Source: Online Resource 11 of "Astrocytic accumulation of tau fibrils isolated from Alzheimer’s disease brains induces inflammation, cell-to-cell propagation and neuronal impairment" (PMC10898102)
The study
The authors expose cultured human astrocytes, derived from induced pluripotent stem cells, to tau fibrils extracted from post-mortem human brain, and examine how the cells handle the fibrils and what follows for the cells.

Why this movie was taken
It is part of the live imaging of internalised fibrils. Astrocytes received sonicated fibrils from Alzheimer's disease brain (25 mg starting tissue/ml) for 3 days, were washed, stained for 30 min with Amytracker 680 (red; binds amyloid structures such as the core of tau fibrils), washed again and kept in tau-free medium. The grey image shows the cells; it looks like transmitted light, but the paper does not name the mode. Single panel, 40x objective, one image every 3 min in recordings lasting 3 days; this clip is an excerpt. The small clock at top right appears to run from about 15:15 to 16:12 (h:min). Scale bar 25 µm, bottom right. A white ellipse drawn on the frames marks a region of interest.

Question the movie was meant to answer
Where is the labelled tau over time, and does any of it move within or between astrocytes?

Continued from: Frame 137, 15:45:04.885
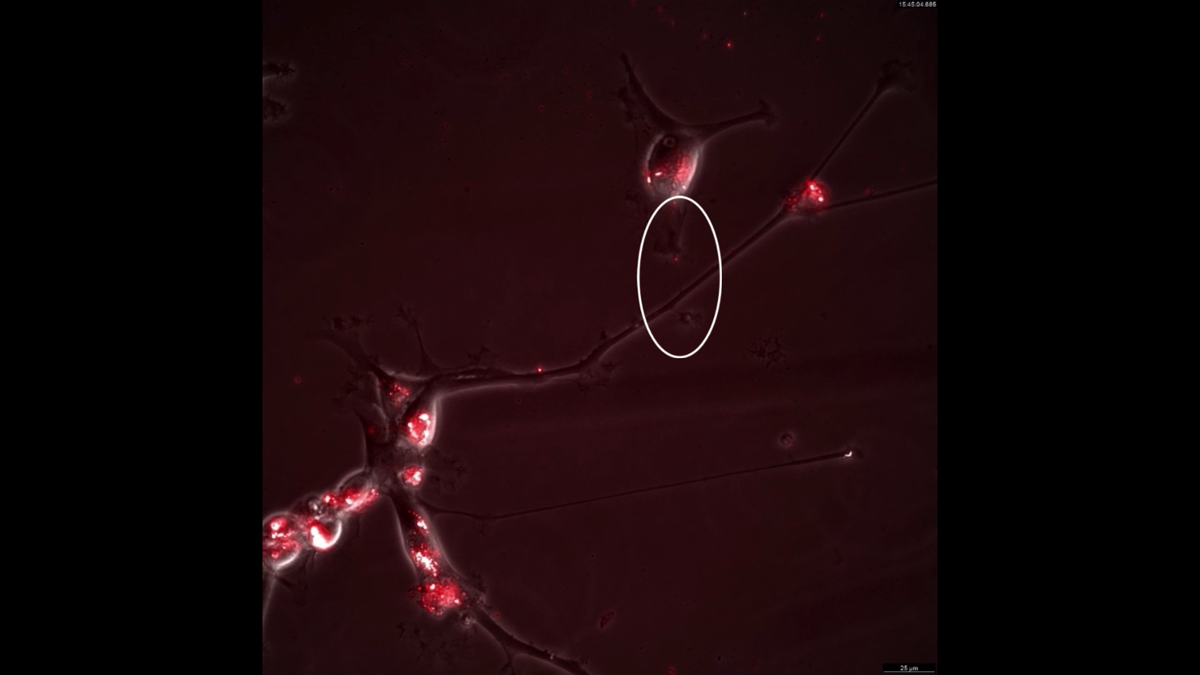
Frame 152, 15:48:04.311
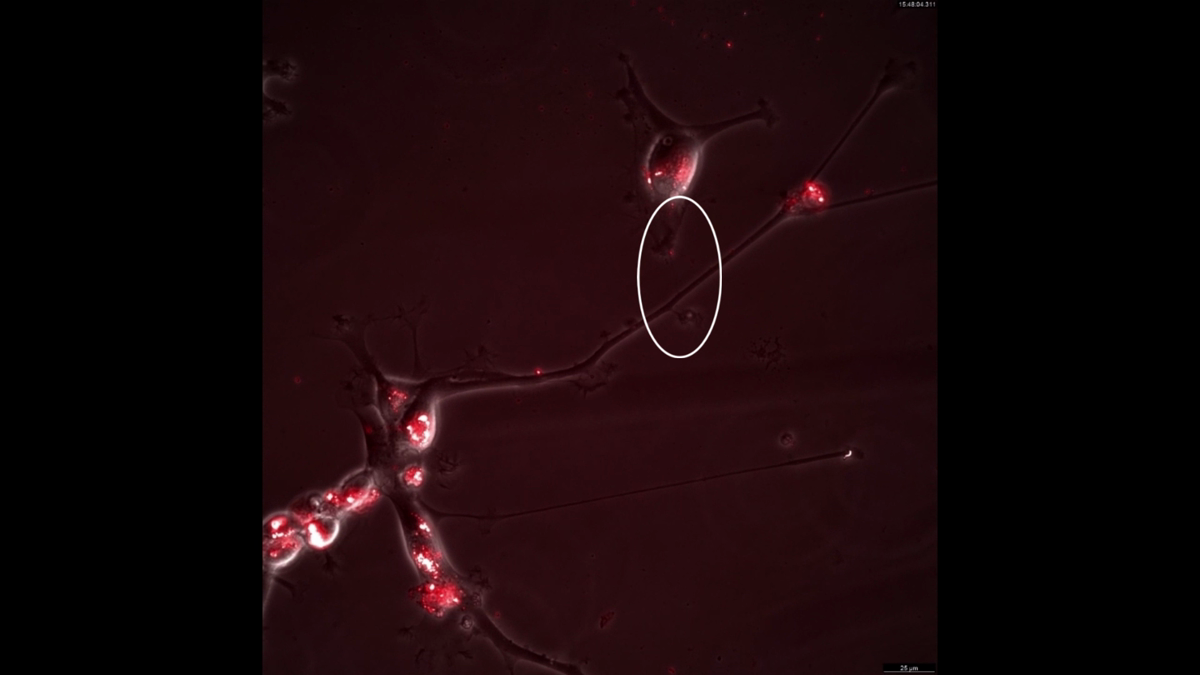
The multipolar astrocyte's sheet now meets the faint amyloid punctum, closing the gap of about 3 µm left earlier. The label moves about 4 µm toward the sheet and along it and overlaps its lower edge, while the cell body stays put and the edge itself extends slightly. The contact therefore probably comes from the particle being carried in along the thread, by retrograde actin flow or motors, together with local protrusion. A faint trace of thread remains between the contact and the long process. The punctum could be stuck to the membrane, lying under the sheet or already inside; this two-dimensional view cannot tell, so contact is supported but internalisation is not.

In the long process, the bright punctum shifts only 1–2 µm, mostly sideways with the process, so it shows no independent run. In the cluster, the small triangular labelled body's load moves 2–3 µm inward and compacts, while its rounded neighbour barely moves, suggesting local tension. The unlabelled fan draws into compact folds as other edges put out new ones, consistent with continued actin ruffling.

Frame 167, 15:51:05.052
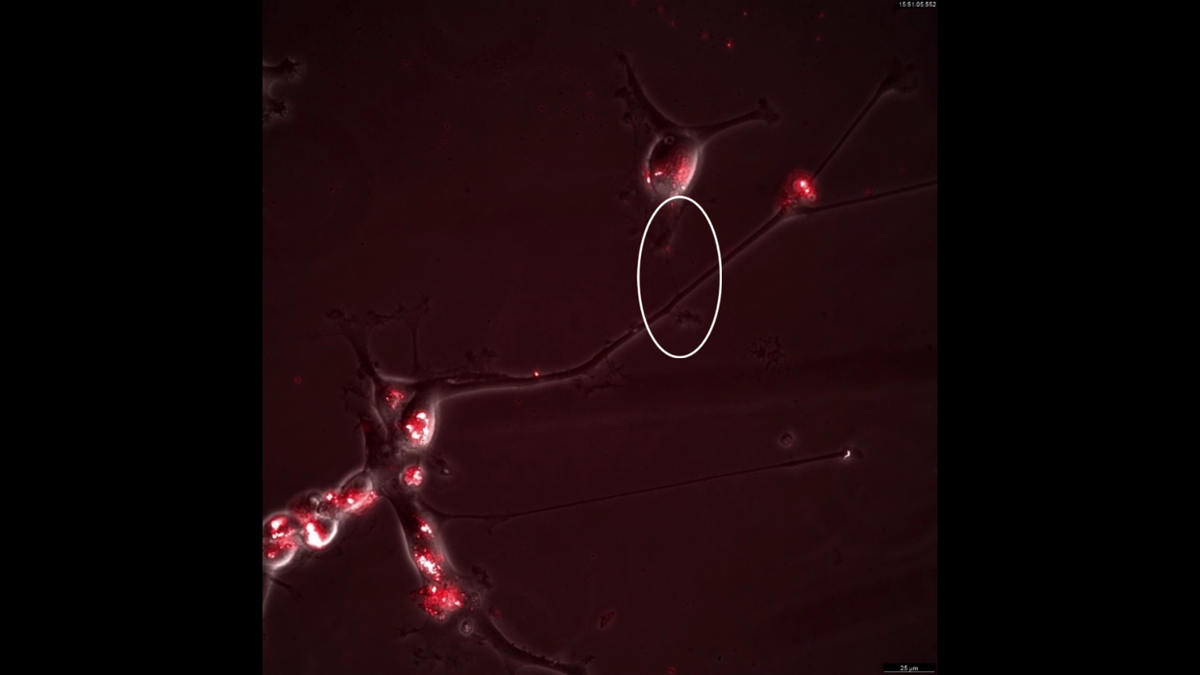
The multipolar astrocyte now carries the faint amyloid punctum along with its retracting edge. Both move about 2–3 µm toward its stationary body, and the label keeps its place at the sheet's lower tip. This shared motion suggests the particle is physically coupled to the edge, probably drawn by actomyosin contraction or retrograde actin flow. The thread stands out again where it joins the long process, so the link between the two cells outlasts the label's passage along it. The punctum does not move deeper into the sheet, so surface attachment and uptake both remain possible.

The small loaded cell at the far end of the long process changes most. Its body swings about 5 µm back off the line of the processes, close to where it lay at 15:24, and its clumps regroup with a soft halo. Cortical contraction or partial loss of adhesion could move it; the halo suggests that some of its load lies out of focus.

The bright punctum in the long process moves only about 1 µm, while the spindle-shaped cell's load slips back 1–2 µm, suggesting its pull has relaxed.

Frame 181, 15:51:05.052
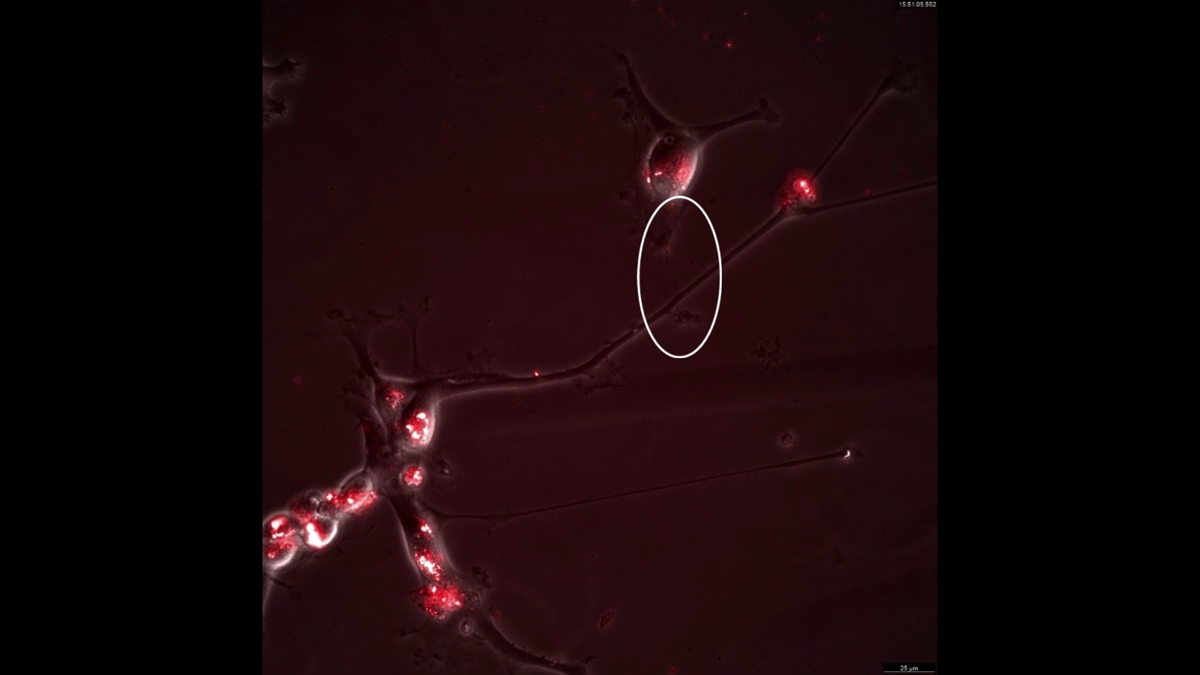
The astrocytes show no change here because the clock still reads 15:51:05: this is the same time point held on screen, so it cannot be read as a pause in transport or a stable attachment. The faint amyloid punctum therefore remains at the lower tip of the multipolar astrocyte's sheet, still short of its cell body, with surface attachment and uptake both open.

One detail in this image matters for what follows. That astrocyte already holds plenty of labelled material in its body, and another faint speck lies near the base of the sheet. If the punctum moves further in, it could become hard to tell from the cell's own load, and at three-minute sampling its disappearance among those puncta would not by itself prove internalisation.

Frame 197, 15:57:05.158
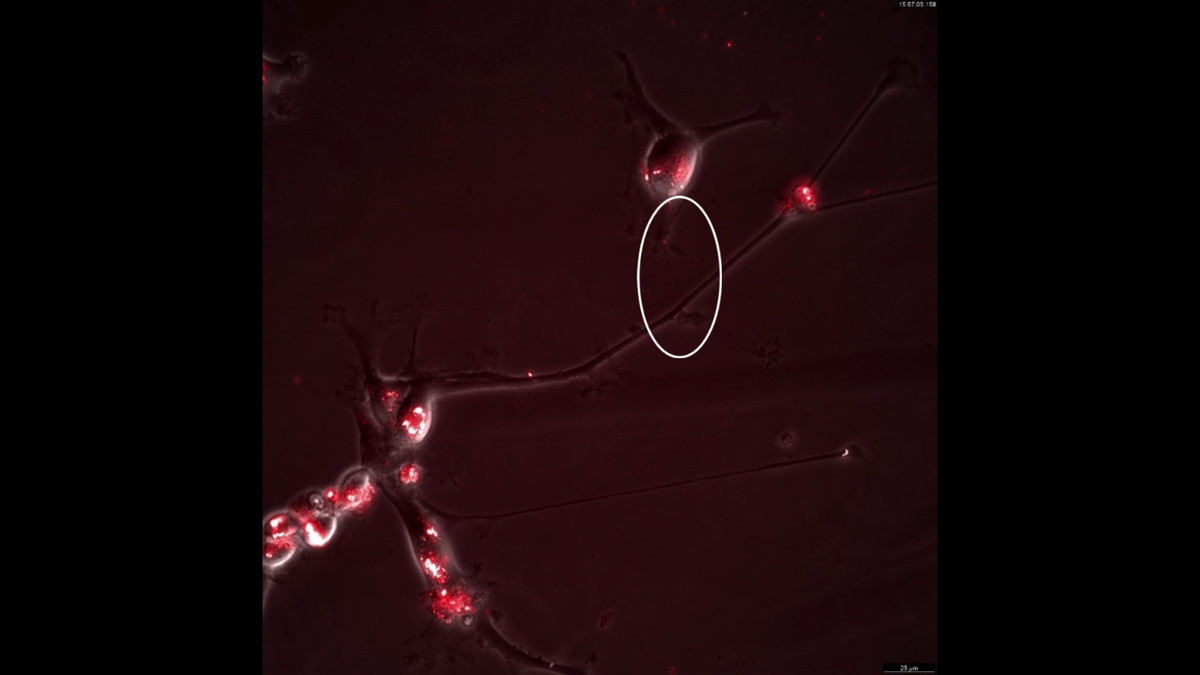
The multipolar astrocyte now holds the faint amyloid punctum within the outline of its sheet rather than at the very tip. Over these six minutes the label moves another 3–4 µm toward the nearly stationary body, while the narrow sheet extends short, forked projections beyond it. Continued retrograde actin flow, carrying membrane or cargo inward while actin assembles at the edge, would explain both. Label on the surface, beneath the sheet or inside would look alike, so internalisation remains unproven. Meanwhile the long process retreats about 4 µm from this cell, yet a straight thin thread still joins it to the forked edge, so the contact survives as the cells draw apart.

In the long process, the bright punctum creeps 3–4 µm toward the cluster in two small steps, a slow net drift without a visible fast run.

The far loaded cell settles back toward the line of its processes, its clumps separating again. This makes the earlier swing more likely a reversible contraction than lasting rounding up. The spindle-shaped cell's load moves 2–3 µm away from the cluster while the rounded cell at the process base shifts about 3 µm the other way, suggesting that tension between them has eased or reversed.

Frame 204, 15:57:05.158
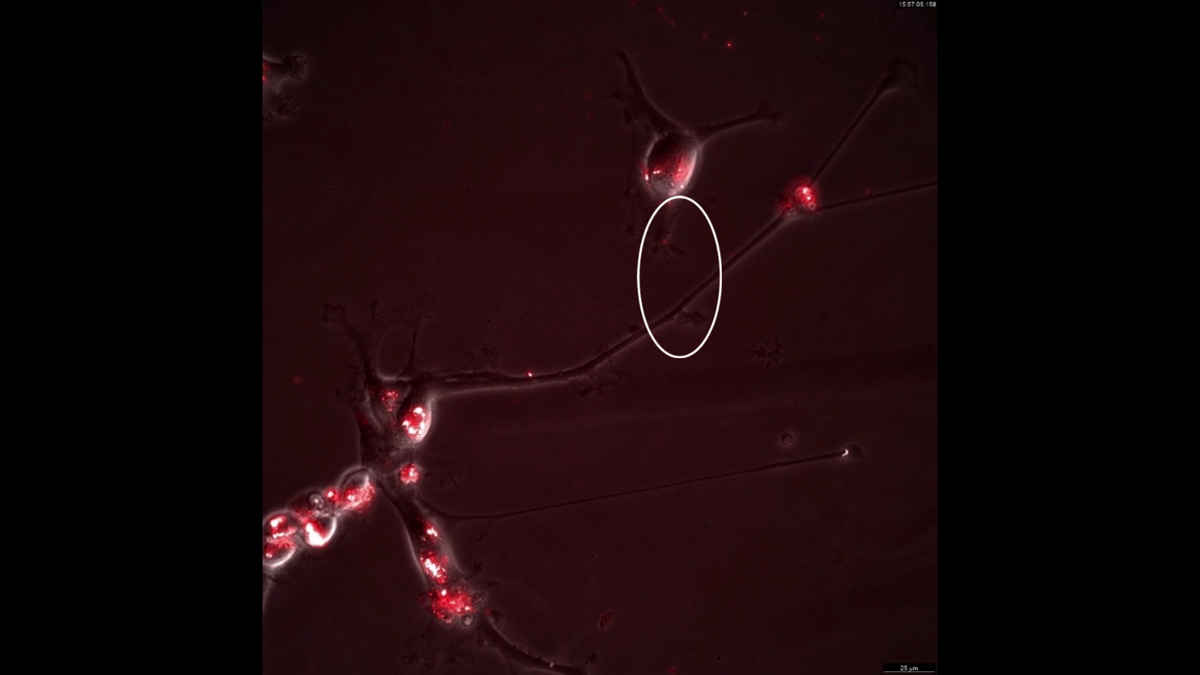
The astrocytes show no change here because the clock still reads 15:57:05. This is the same time point held on screen, so the stillness says nothing about pausing or anchoring of the labelled amyloid.

At this time point, the multipolar astrocyte has the faint punctum near the forked lower end of its sheet, still more than 20 µm from the cell body where lysosomes are usually concentrated. A very thin thread, about 20 µm long and without label, still crosses the gap from that fork to the long process. The label has therefore moved into the upper cell's territory while the two cells stay connected. That fits a handover of material between them; in other work, human astrocytes pass tau to one another by membrane contact and through tunnelling nanotubes (PMC10276914). Whether the particle was inside the long process at the start or only stuck to its surface remains unknown, as does whether this thread is open-ended and whether the upper astrocyte has internalised the label.

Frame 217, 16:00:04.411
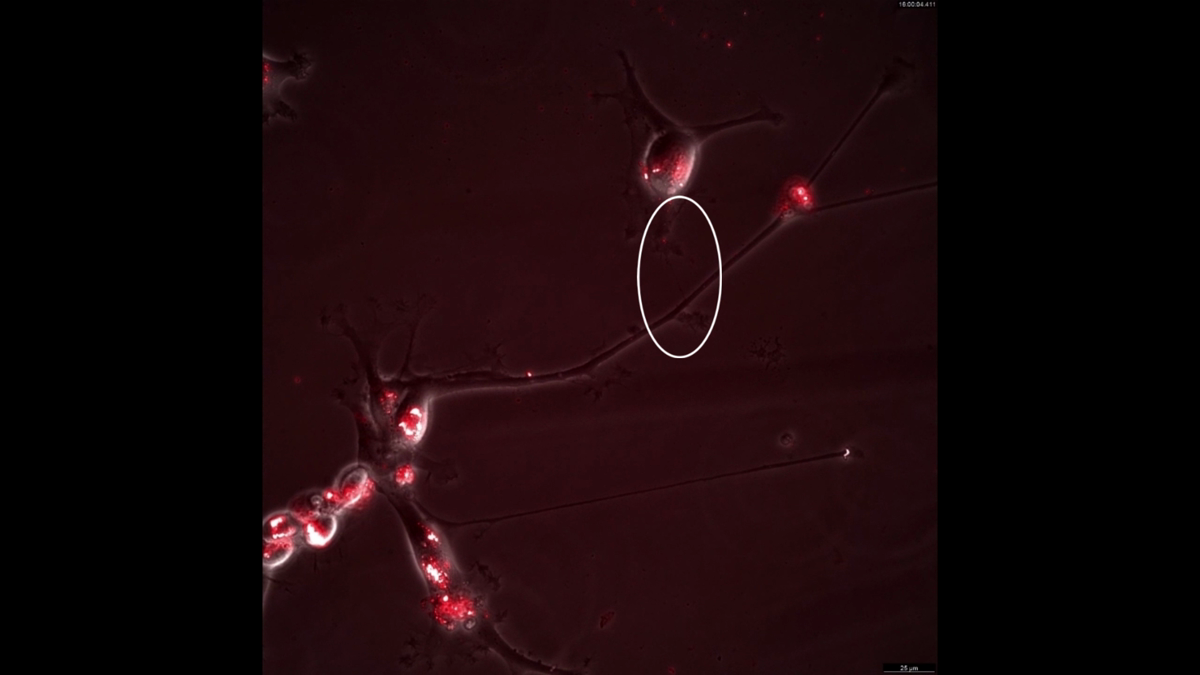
The multipolar astrocyte keeps the faint amyloid punctum in its sheet, and inward movement has stopped: the label shifts about 1 µm, but the cell body shifts as far in the same direction, away from the long process, so their distance does not change. The whole cell is moving slightly with its cargo in place. Slower retrograde actin flow or a firmer hold on the membrane could explain the halt, which does not settle whether the particle is inside. The thin thread to the long process remains taut and straight. At its opposite end, the same cell puts out a thin side branch about 10 µm long, near where it withdrew one earlier, so these processes are probably exploratory and driven by actin.

In the long process, the bright punctum stays essentially in place while the loaded rounded cell at its base moves about 2 µm away, so the punctum is not simply towed with that body. The spindle-shaped cell's whole load slides about 3 µm farther from the cluster, taking the thin fibre's base along, which supports continued relaxation or opposing traction rather than transport of separate puncta. The unlabelled fan beside the small rounded body spreads again, consistent with repeated ruffling.

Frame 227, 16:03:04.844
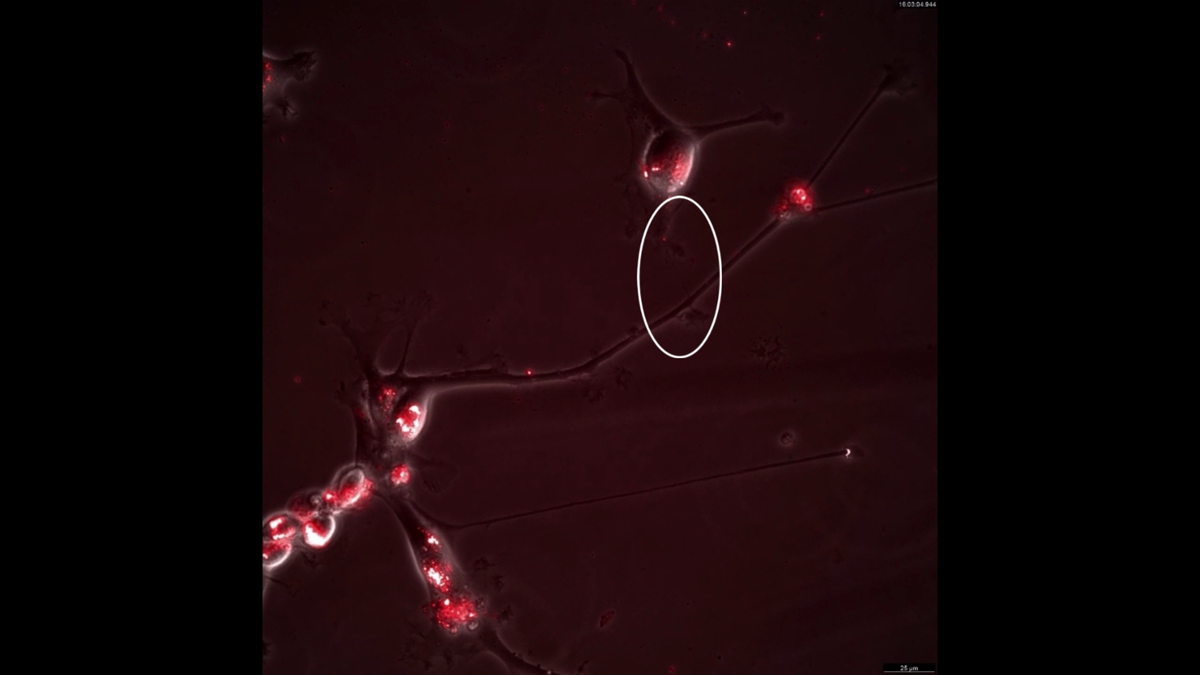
The multipolar astrocyte keeps the faint amyloid punctum in its sheet without drawing it closer: label and cell body both shift by less than 1 µm in the same direction and their distance is unchanged, while the forked lower edge stays spread beyond. Such a halt well short of the perinuclear region argues against a sustained motor-driven run there, and fits cargo held on or in the sheet as the whole cell creeps. Uptake remains unproven. The thread from the fork to the long process is still in place.

In the long process, the bright punctum shifts less than 1 µm sideways with the process itself, so it shows no transport of its own.

The cluster's cells continue to separate. The spindle-shaped cell's load slides another 2 µm or so outward, while the rounded cell at the process base and the small rounded body each move about 2 µm the other way, consistent with opposing traction. The small body's unlabelled fan spreads wider and thinner, as in earlier ruffling. The far loaded cell keeps its position and shape, with only small rearrangements of its clumps.

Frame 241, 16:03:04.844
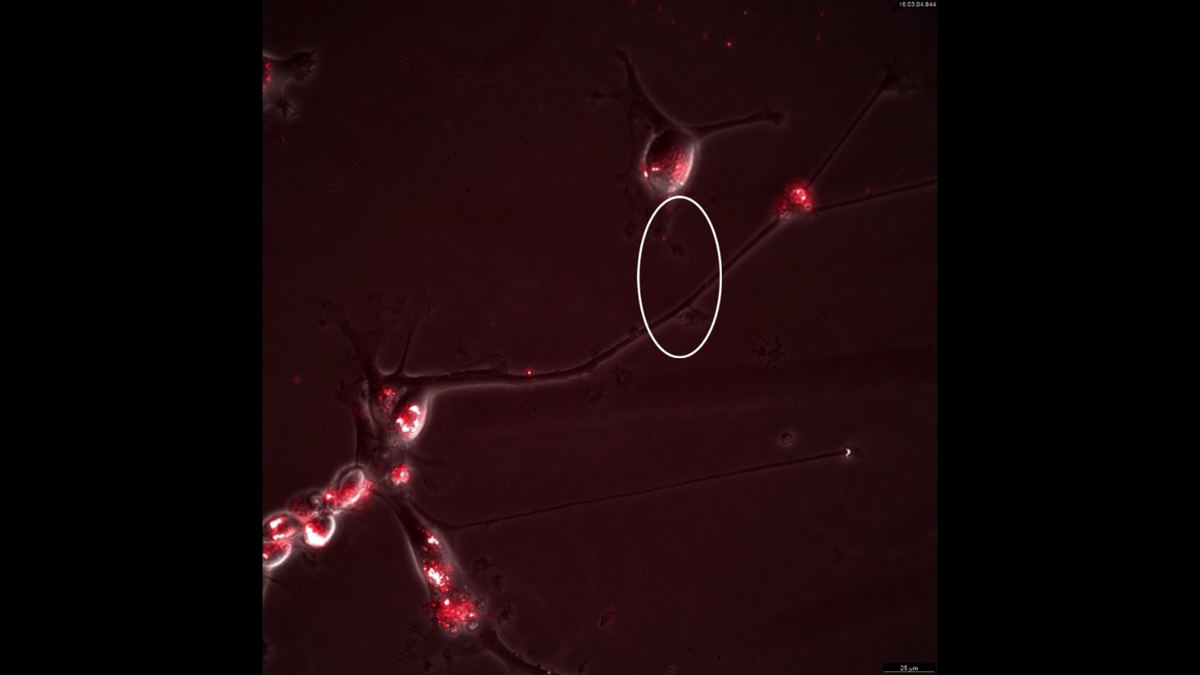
The astrocytes show no change here because the clock still reads 16:03:04. This is the same time point held on screen, so the stillness says nothing about whether the amyloid has paused or become anchored.

At this time point, the faint punctum in the multipolar astrocyte's sheet lies roughly 30 µm from the long process where it was first seen, but still more than 20 µm from the upper cell's body. It has therefore changed territory without visibly joining the cell's main store of label, and uptake remains unproven. The unlabelled thread still links the sheet to the process, so the route the label probably took is intact.

The bright punctum sits along the upper edge of the long process, 2–3 µm from its middle. It could be in a vesicle bulging the membrane, or stuck to the outside and carried by membrane or actin flow. Transport by motors inside the process is therefore only one possible reading of its movements.

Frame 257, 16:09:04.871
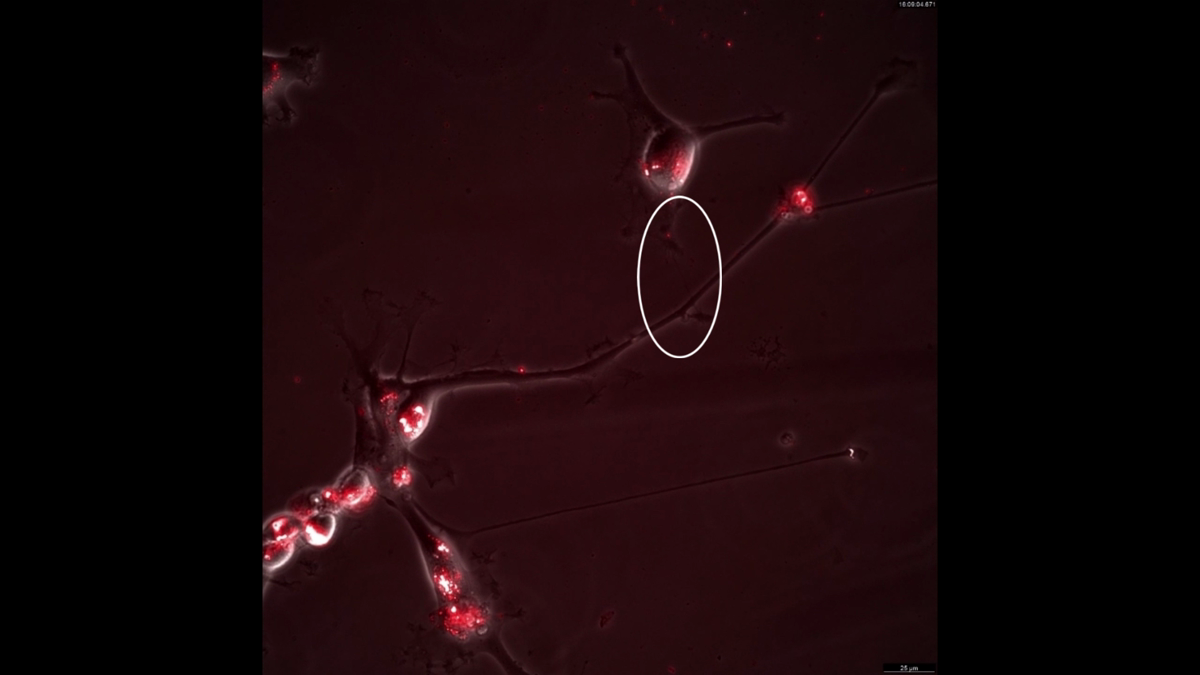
The faint amyloid punctum shifts within the multipolar astrocyte's sheet rather than being reeled far in. Over six minutes it moves about 3 µm, partly sideways, while the cell body shifts about 1 µm away from the long process, so the gap between label and body closes by only about 1 µm. The forked lower edge narrows at the same time. Actomyosin remodelling of the sheet or slow retrograde flow would explain this. The punctum is still about 20 µm short of the cell's main store, so surface attachment and uptake remain open. The thread beyond it still reaches the long process.

In the long process, the bright punctum resumes its drift, moving 3–4 µm toward the cluster in two similar steps. The rounded cell at the base shifts about 2 µm the opposite way, so that body is not dragging the punctum. This favours movement relative to the process, either as slow net transport of a vesicle or as flow of membrane or cortical actin carrying a surface particle.

The spindle-shaped cell carries its whole load another 6 µm from the cluster, taking the thin fibre's base along. New thin protrusions appear along the long process while others shrink, consistent with actin-driven exploration, and they carry no visible label.

